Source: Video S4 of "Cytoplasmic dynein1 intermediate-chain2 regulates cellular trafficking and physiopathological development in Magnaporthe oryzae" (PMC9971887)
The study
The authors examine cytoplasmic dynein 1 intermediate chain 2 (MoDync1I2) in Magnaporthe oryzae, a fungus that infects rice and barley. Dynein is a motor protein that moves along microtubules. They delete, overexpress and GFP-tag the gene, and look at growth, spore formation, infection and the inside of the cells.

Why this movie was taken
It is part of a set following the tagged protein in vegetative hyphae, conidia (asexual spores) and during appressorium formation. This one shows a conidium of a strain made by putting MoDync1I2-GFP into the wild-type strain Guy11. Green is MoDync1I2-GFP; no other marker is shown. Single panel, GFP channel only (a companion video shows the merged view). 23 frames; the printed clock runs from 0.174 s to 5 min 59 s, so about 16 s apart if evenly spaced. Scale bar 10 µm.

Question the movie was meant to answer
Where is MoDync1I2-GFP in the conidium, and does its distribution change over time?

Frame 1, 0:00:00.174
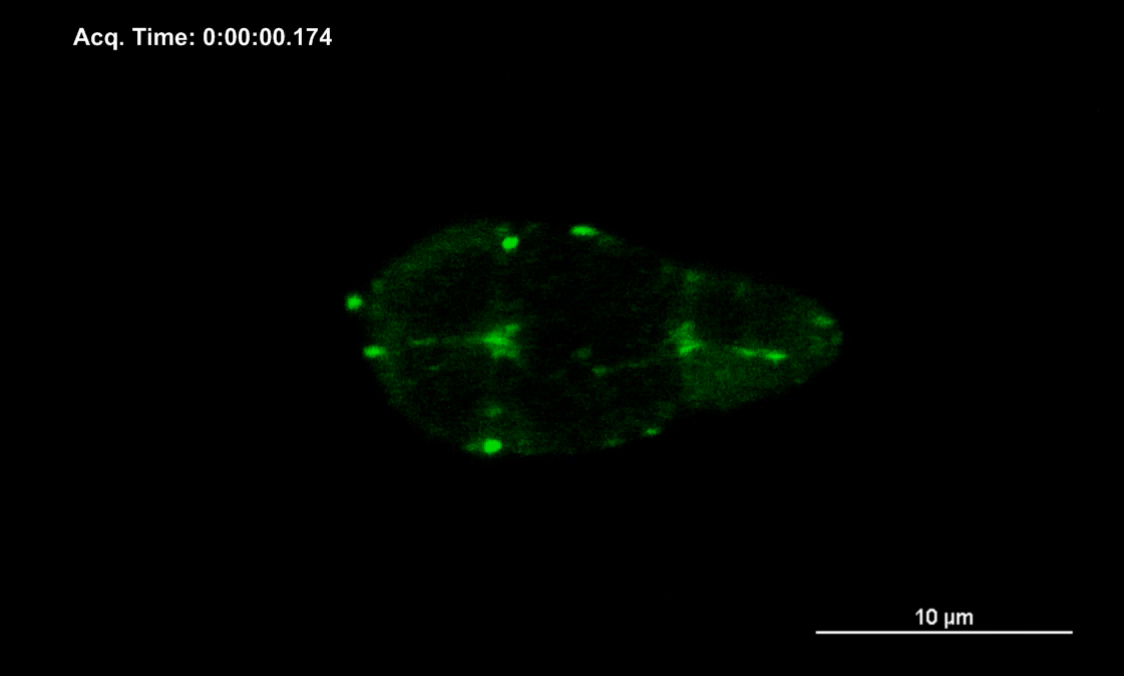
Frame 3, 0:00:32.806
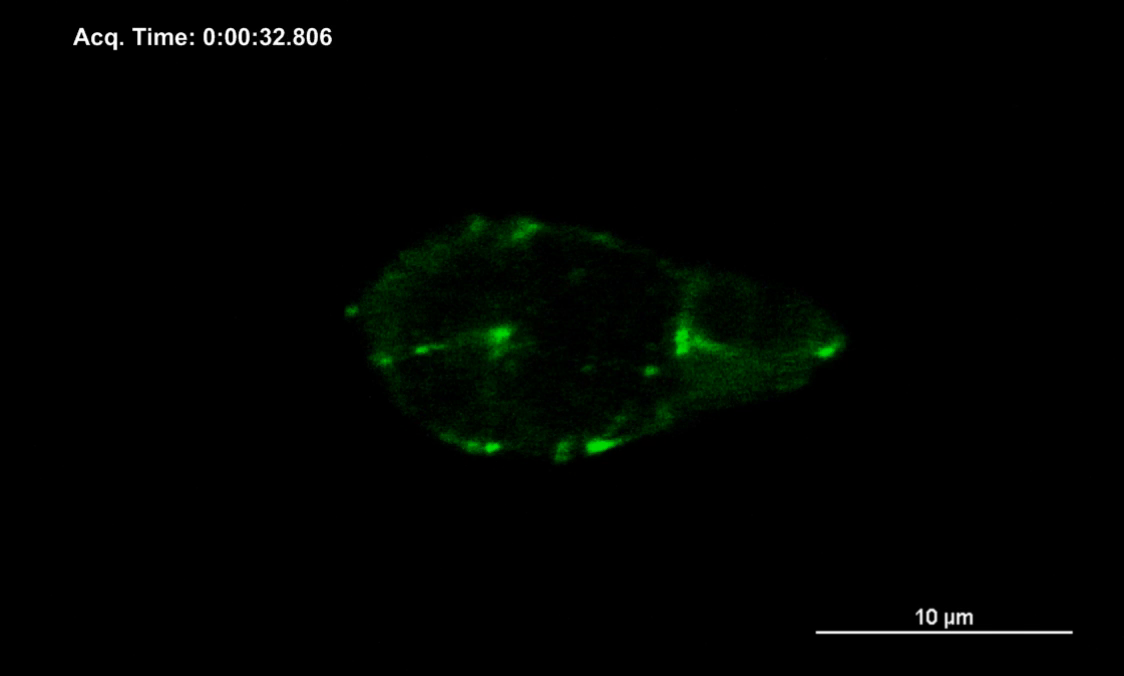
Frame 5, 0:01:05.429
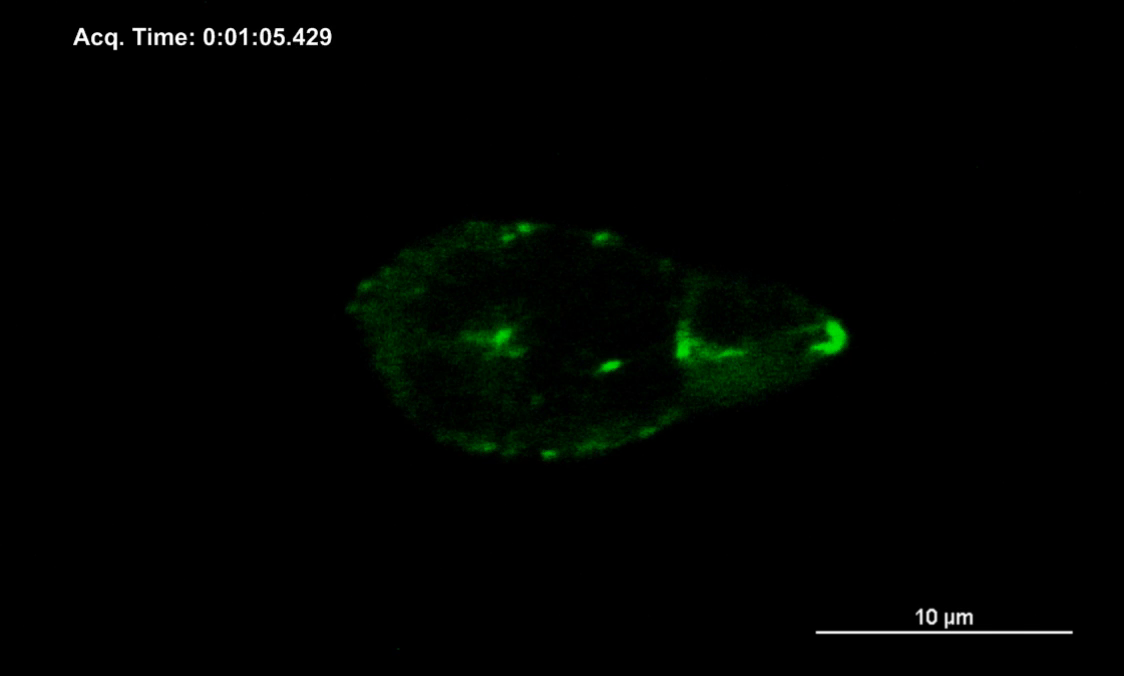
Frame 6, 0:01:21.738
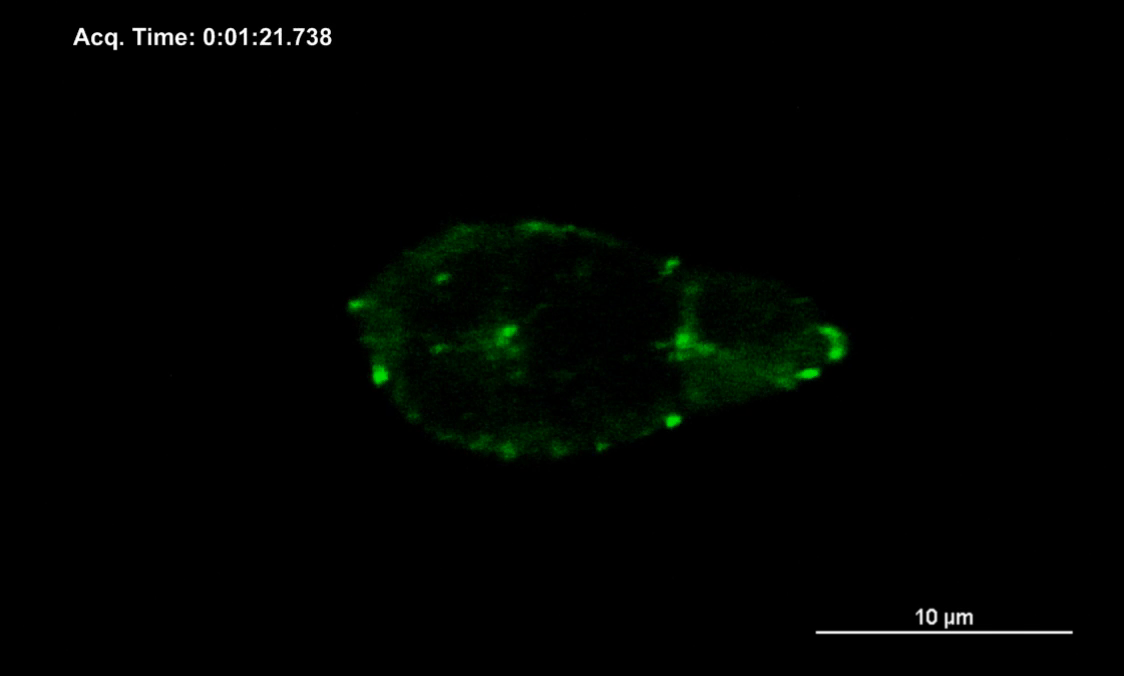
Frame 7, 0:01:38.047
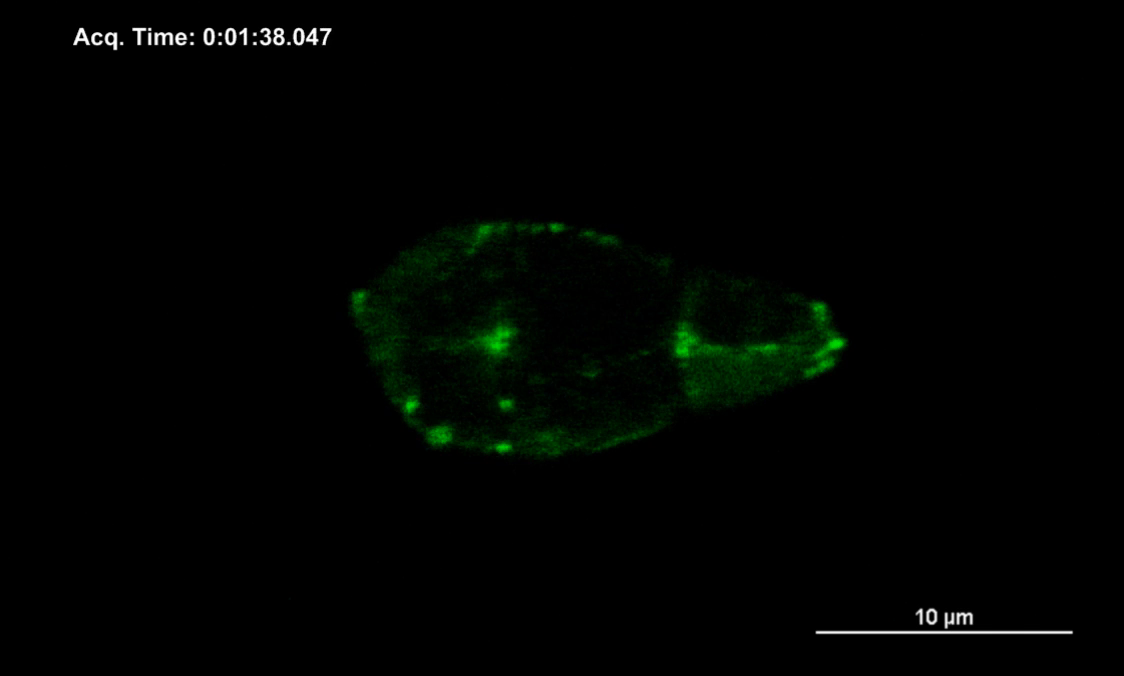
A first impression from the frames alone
The two septal hubs appear to serve the end cells and largely bypass the middle cell. Seen: both mid-septal pools last throughout, but their tracks are lopsided. From the basal septum, most clear tracks enter the basal cell (frames 1, 3, 8, 9, 11, 22). From the apical septum, most enter the apical cell (frames 1, 4, 7, 9, 12, 16, 19). Tracks into the middle cell are fewer, fainter and shorter (frames 7-10), and no track ever joins the two hubs, although they face each other on the long axis about 7 µm apart. The earlier notes treat the hubs as two-sided. Inference: each hub may have an outward polarity, with microtubules nucleated or dynein released mainly toward the spore ends, where germ tubes can form. Alternatively, the middle cell's contents may push its microtubules out of this focal plane.

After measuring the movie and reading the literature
Dynein streaks favour a spore's end cells
In one three-celled fungal spore, seen in one focal plane, streaks of a dynein protein run from the middle of each cross-wall mostly into the end cells; one wall also sends weaker streaks into the middle cell, and why is untested.

The tests that would settle this, tubulin and γ-tubulin in z-stacks of many spores, cannot be run on these files. What follows concerns one spore in one plane.

A conidium of the rice blast fungus has three cells in a row, parted by two septa. A bright pool of MoDync1I2-GFP sits mid-septum on each, 7.1 µm apart, throughout. The first reader saw tracks running mainly into the end cells and asked whether the hubs face outward.

The lopsidedness is there. In a ray measurement the basal hub has an outward track in 14 of 23 frames and none inward; the apical hub has 19 outward and 5 inward; decoys give 0 to 2. Outward contrast is larger in 23/23 and 22/23 frames.

Two parts of the claim are too strong. The apical hub does not bypass the middle cell: by eye, lines or bead rows run inward in frames 1, 7-10 and 13. And its asymmetry is largely one of brightness: divided by local haze, contrast is 2.94 outward and 2.51 inward, and outward wins in only 7/23. That correction is itself weak, because noise inflates it in the dark middle cell, where decoys give about 1.0-1.2. The basal bias survives it (2.23 against 0.60; 20/23). Artificial lines of contrast 20 were found in 67/69 trials, of contrast 5 in none, so faint inward tracks could be hidden. 'No track joins the hubs' is untested: the path search failed against decoys, and frame 2 has a faint broken line.

The DIC movie suggests a cause, not a proof. Large GFP-free bodies confine end-cell cytoplasm to axial strands, where the tracks lie; the middle cell is granular and nearly free of haze (2-5 grey levels, against 13-33). Its tracks may be dim, cortical or out of plane. The only other conidium, germinated, has a basal hub with little side preference (0.70 against 0.61). That speaks against a general outward polarity, but since its middle cell also holds a vacuole, contents alone do not predict a bias either.

The paper reports cytoplasm and microtubule plus ends; the passages read do not discuss septal hubs or sides. Fig 2B shows a similarly dim middle cell; Fig 2C, after germination, has streaks there. Septal microtubule-organizing centres are known in Aspergillus hyphae. New, at most, is the one-sided basal hub in one spore. I favour cell contents and focal plane (0.6); outward polarity is neither shown nor excluded.

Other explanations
1. Outward-polar hubs (nucleation or dynein release mainly toward spore ends). For: outward contrast larger in 23/23 and 22/23 frames; basal bias survives haze division in 20/23. Against: apical hub sends lines inward in 6/23 frames by eye; 0 of 1 other conidium agrees. Untested: needs tubulin and γ-tubulin. About 0.15.
2. Less MoDync1I2-GFP or fewer microtubules in the middle cell, hubs symmetric. For: very low middle-cell haze. Against: bright puncta occur there; near-hub haze is not low in the second conidium. Not separable from optical exclusion or absorption by contents. About 0.18.
3. Detection artefact from bleaching or display. For: the by-eye middle-cell lines all precede frame 14, and the cell mean falls 35%. Against: the bias is strong in early frames, and end-cell-bright tracks would be detected. About 0.07.
4. Hubs are pore-associated pools, not nucleation sites: compatible with all the above and untested; direction cannot be read at 16 s spacing.

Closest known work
Nearest opened: PMC10823093, which states that the septal pore of Aspergillus nidulans is a microtubule-organizing centre and lists septal proteins APS-2 and SPA-10 in Neurospora. Same: septum-centred organiser in a filamentous ascomycete. Differs: hyphae, no dynein, no comparison of the two sides, no spores. Left as new: only the side-to-side difference of dynein streaks at conidial septa, in one spore.
PMC4502552 (opened): tubulin, plus-end and minus-end markers in Zymoseptoria; passages returned did not describe septal asymmetry.
PMC6065395 (opened): dynein/dynactin in A. nidulans; the only relevant septum passage returned is a cell definition.
PMC9882315 (opened): hitchhiking in A. nidulans; passage returned gives general microtubule polarity.
PMC6478894 (abstract only): CK2 at septal pores of M. oryzae; same place, different protein.
From memory, a lead not a test: A. nidulans work on septal organisers and dynein at septa in hyphae.
No paper found in ten searches compares the two faces of conidial septa; the open-access search is limited.

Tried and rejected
A minimum-cost path search for a track joining the hubs gave values like those of decoy paths shifted 45 px, so it cannot decide. Placing the hub on one face of the septum: mean profiles are skewed outward (basal 47 v 27, apical 43 v 19 at 20 px), but haze is skewed the same way, and in the second conidium the profile at 20 px leans the other way (19.0 outward v 27.3 inward). Reading polarity from spot movement: 16 s spacing is too long to follow spots.

